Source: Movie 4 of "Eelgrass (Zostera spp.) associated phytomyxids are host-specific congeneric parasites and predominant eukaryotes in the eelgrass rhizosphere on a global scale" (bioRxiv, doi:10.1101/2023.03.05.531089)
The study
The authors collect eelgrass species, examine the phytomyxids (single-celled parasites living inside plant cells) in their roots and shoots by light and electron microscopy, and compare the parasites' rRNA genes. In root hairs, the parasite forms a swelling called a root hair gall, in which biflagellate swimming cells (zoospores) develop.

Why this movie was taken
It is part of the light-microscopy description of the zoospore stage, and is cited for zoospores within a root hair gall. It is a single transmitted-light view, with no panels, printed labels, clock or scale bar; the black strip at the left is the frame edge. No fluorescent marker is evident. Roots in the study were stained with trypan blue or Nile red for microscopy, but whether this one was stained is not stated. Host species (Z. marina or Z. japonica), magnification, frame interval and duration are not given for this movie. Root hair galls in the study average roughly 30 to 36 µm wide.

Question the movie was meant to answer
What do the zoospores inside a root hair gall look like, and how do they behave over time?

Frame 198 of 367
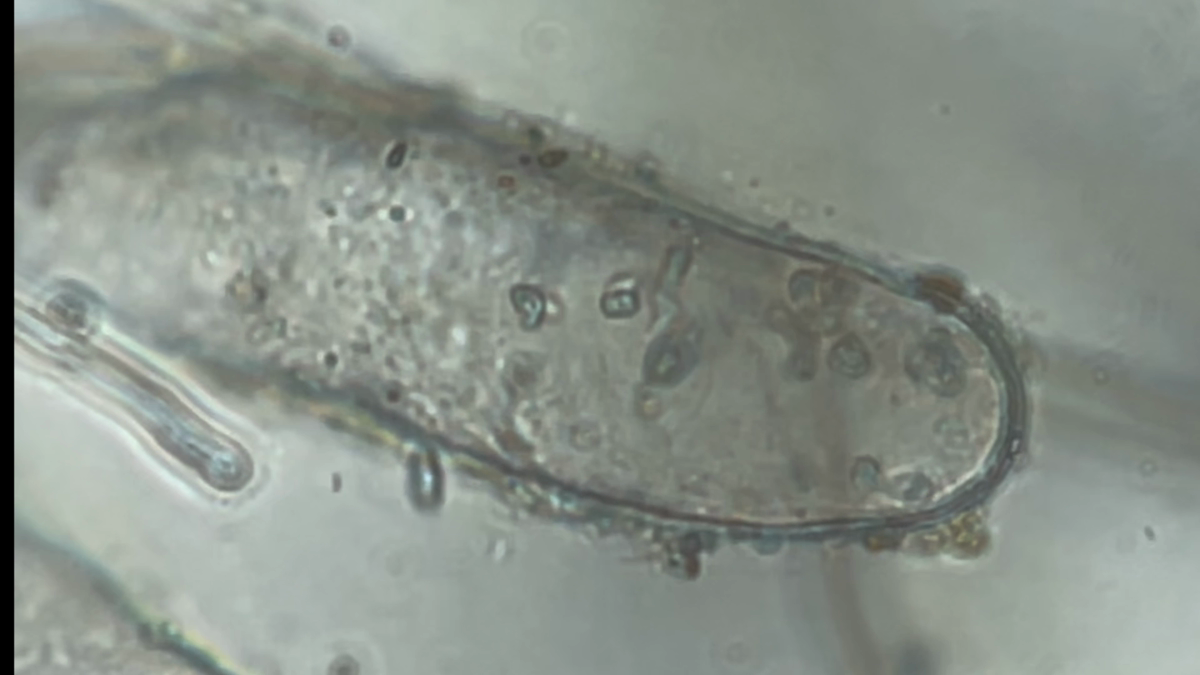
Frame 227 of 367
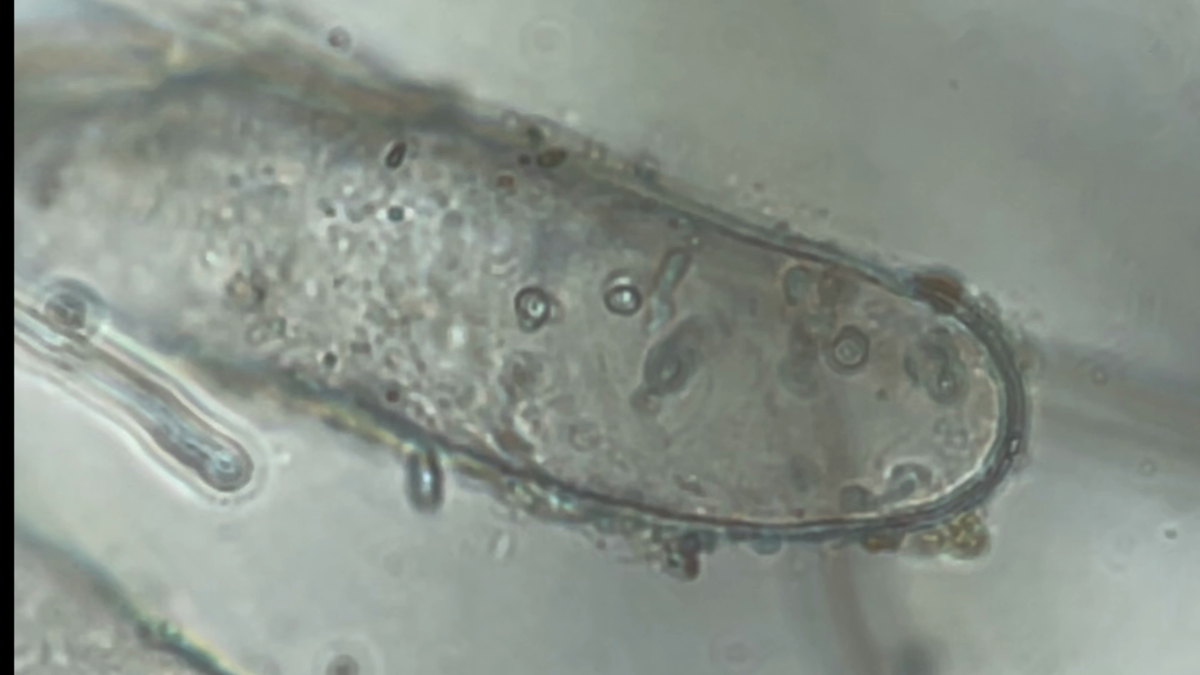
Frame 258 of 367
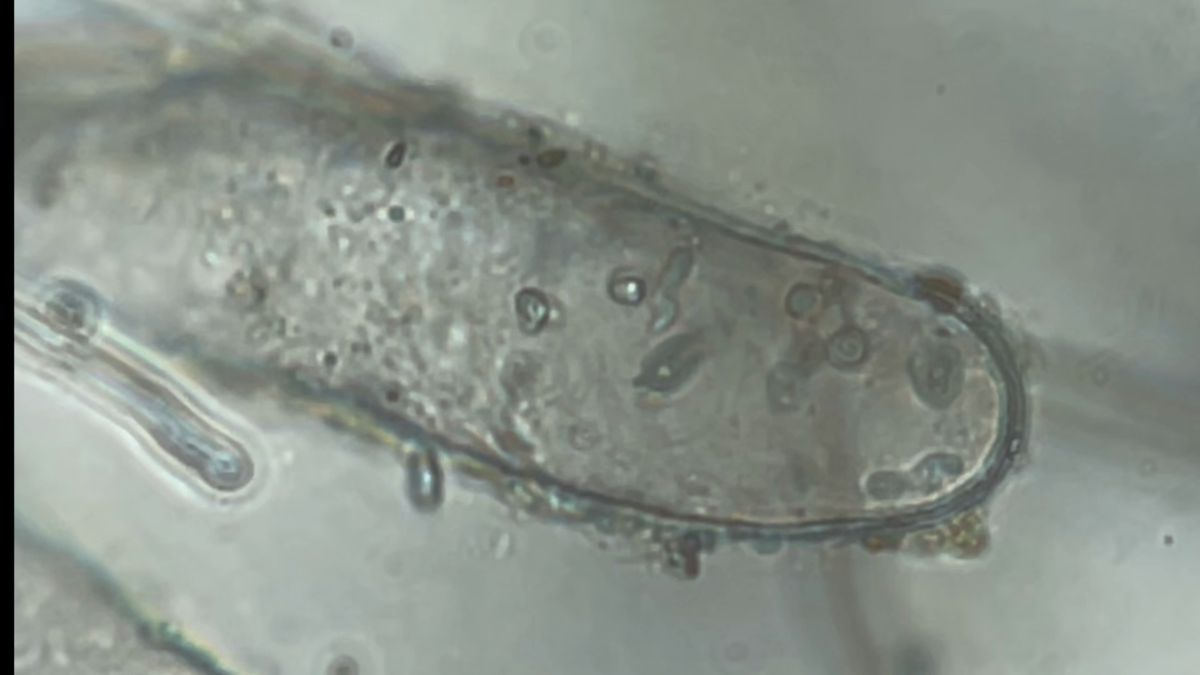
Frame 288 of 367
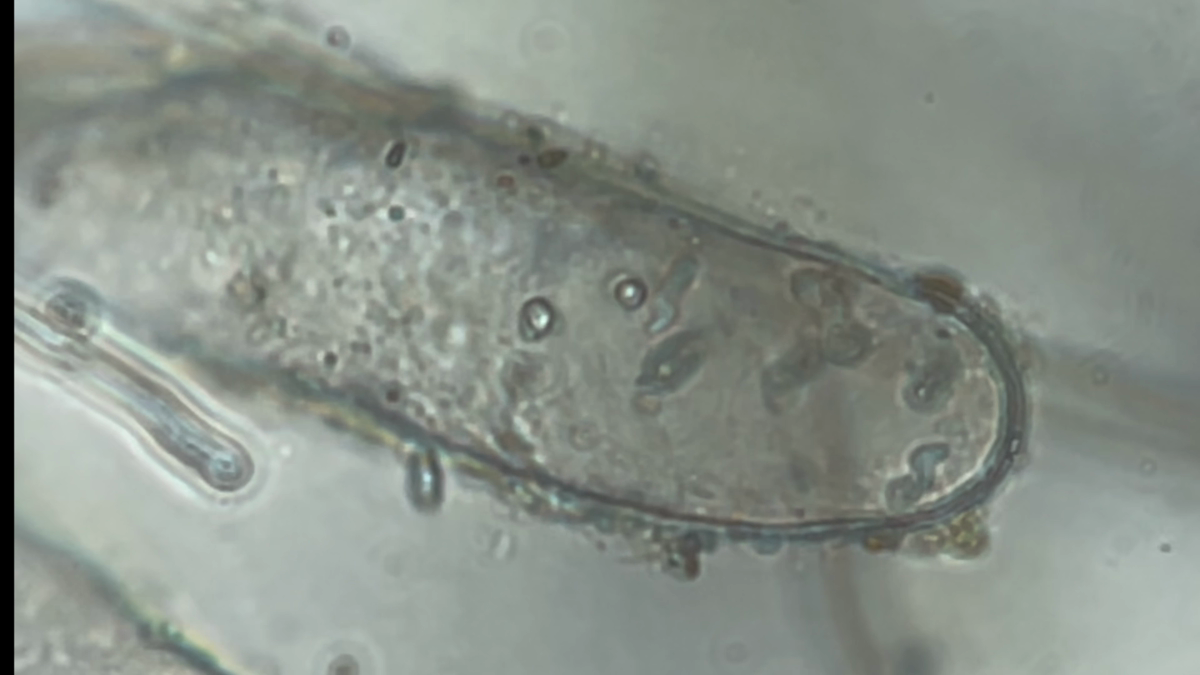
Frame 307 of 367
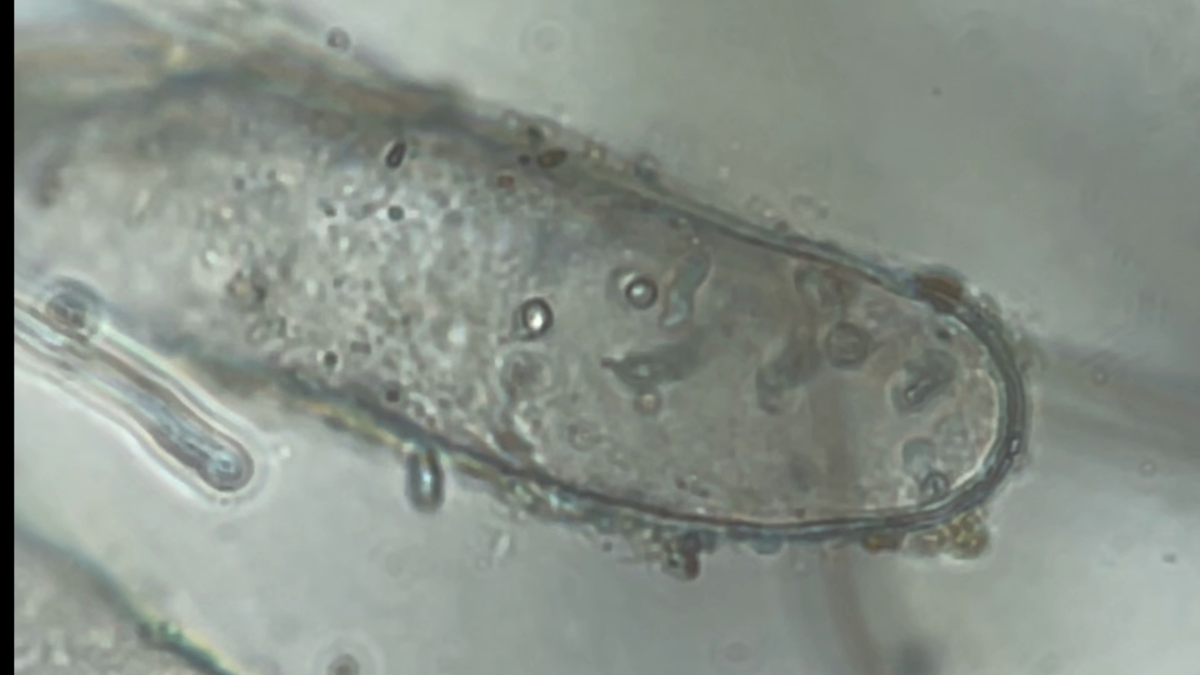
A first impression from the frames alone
Two joined doublets each become one round, bright-centred body, but one later shows two lobes again. Seen: both forms start as clear doublets, shorten to a compact body with a pale side lobe by about frames 189-220, then look round with a bright centre. The dumbbell does this first (about 227-258) and the bridged pair later (about 262-272). From about frame 325 a bright, defocused lobe lies beside the former dumbbell, whose in-focus part is rod-like by 356-367. The rear body stays round to the end. Inference: at least the dumbbell may not have fused or encysted but tipped until its long axis lay along the optical axis, since a column viewed end-on would act as a lens with a bright centre. The rear body, whose partner does not return, remains the only candidate for completed conjugation, contraction or encystment. The same images therefore allow either a sexual event or a simple change of orientation.

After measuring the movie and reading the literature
Paired parasite cells look round when viewed end-on
Two joined pairs of parasite cells inside one eelgrass root hair each come to look like one round bright body, but a second outline comes back into view beside both, so they probably tipped end-on to the camera instead of merging.

No z-stack, membrane label or nuclear stain exists for this clip, so the tilt proposed here is inferred from how outlines change. What is seen comes from one gall in one movie.

Movie 4 shows slowly turning bodies, several of them two-lobed. The paper calls such pairs apparent conjugation and cites this movie. The question is whether two pairs complete something by becoming round.

The change is real in 2 of 2 pairs. The dumbbell becomes a dark ring with a bright centre at about frame 224-227, the rear bridged pair at about 262-271. Centre signal rises from about 6 to 110 and from about 14 to 105-113. Lateral drift stays within 0.3 px, and the two pairs change about 40 frames apart.

In both, a second outline is visible again later. The dumbbell's pale lobe shows until about 253, fades to a crescent at 256-292 and is clear from about 300; contrast runs 60, 13, 58, against about 7 for a background patch. The centre is brightest when the lobe is least visible. The first reader held that the rear partner never returns. Enlargement contradicts this: a pale lobe lies on the right until about 261, neither side shows one at 264-290, and a pale crescent inside a second dark rim lies on the left from about 320 to the end. The crest measure agrees in order but is modest and has no null. That it is the same partner is inference.

Three other bodies picked by eye in this gall, 3 of 3, pass between round and two-lobed outlines. Rounding of outline is therefore reversible here. Round bodies are about one lobe in volume, weak support because edge criteria differ.

Some results go against a simple tilt. Rear brightness stays high by the ring measure after the crescent appears, though a mask measure falls near the end. Only 1 of the 3 other bodies has a strong bright centre. The control bead was lost by the tracker, so no tracked object controls for focus.

The three other movies cannot test this: none has a pair that can be followed.

I conclude that the rounding is mainly a viewing-angle effect, 0.93 likely for the dumbbell and 0.78 for the rear pair. Contraction of the rear cell while attached remains possible. This does not argue against pairing itself: no pair followed is seen to complete fusion, and conjugating, adhering and unseparated sister cells cannot be told apart. Openly licensed searches found no earlier account of the rounding.

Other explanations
Completed merging within the clip. For: a temporary single outline. Against: second outline again in 2 of 2, round body about one lobe in size. About 0.02 dumbbell, 0.07 rear.

Contraction or encystment of one partner while still attached. For: rear body stays round and bright for about 100 frames, ring-measured brightness does not fall. Against: other bodies round reversibly, and the late mask measure falls. About 0.04 dumbbell, 0.1 rear.

Another cell moving behind the rear body gives the left crescent. No such arrival was seen in the montages, but depth is not recorded. About 0.05.

Field-wide focus shift. Against: drift at most 0.3 px laterally and the two bodies change about 40 frames apart. The bead meant to control for focus was lost, so this rests on timing.

What the doublets are is separate: conjugating zoospores, unseparated sisters and adhering cells all fit. Neither doublet is seen to form or to finish.

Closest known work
Nearest is the source preprint 10.1101/2023.03.05.531089 (opened). Same: the two-lobed pairs in Movie 4, called apparent conjugation. Left as new: only that 2 of 2 pairs followed here look round for a while and then show a second outline again, so this clip shows no completed fusion.

PMC13588595 (opened, passages): sexual reproduction in the related Plasmodiophora brassicae remains poorly understood; no doublet dynamics there.

PMC9751365 (opened, keyword passages): P. brassicae zoospores; no zoospore-fusion passage returned.

PMC9543377 (opened, passages): Hillenburgia life cycle; none returned.

PMC12477308 (not opened, abstract opening only): live imaging of Trebouxia flagellate cells and sexual reproduction, an unrelated alga.

End-on brightening is established microscopy knowledge; the search for a citation found nothing relevant.

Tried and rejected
Dark-threshold segmentation merged lobe and halo, so area was not used to judge fusion. One script gave no output and was replaced. Automatic rear-lobe azimuth picked the outer halo, replaced by the two-rim crest plus montage. The control bead was lost by the tracker, so its values are kept only as a static background null; this corrects the first version of this report, which called it a bead. Two zoom montages missed the targets. Automated gall width failed, so no micrometre scale is claimed. Membranes and nuclei cannot be counted at this resolution. A re-tracked bead and a crest null for the rear body were not run, because the call budget was nearly spent.

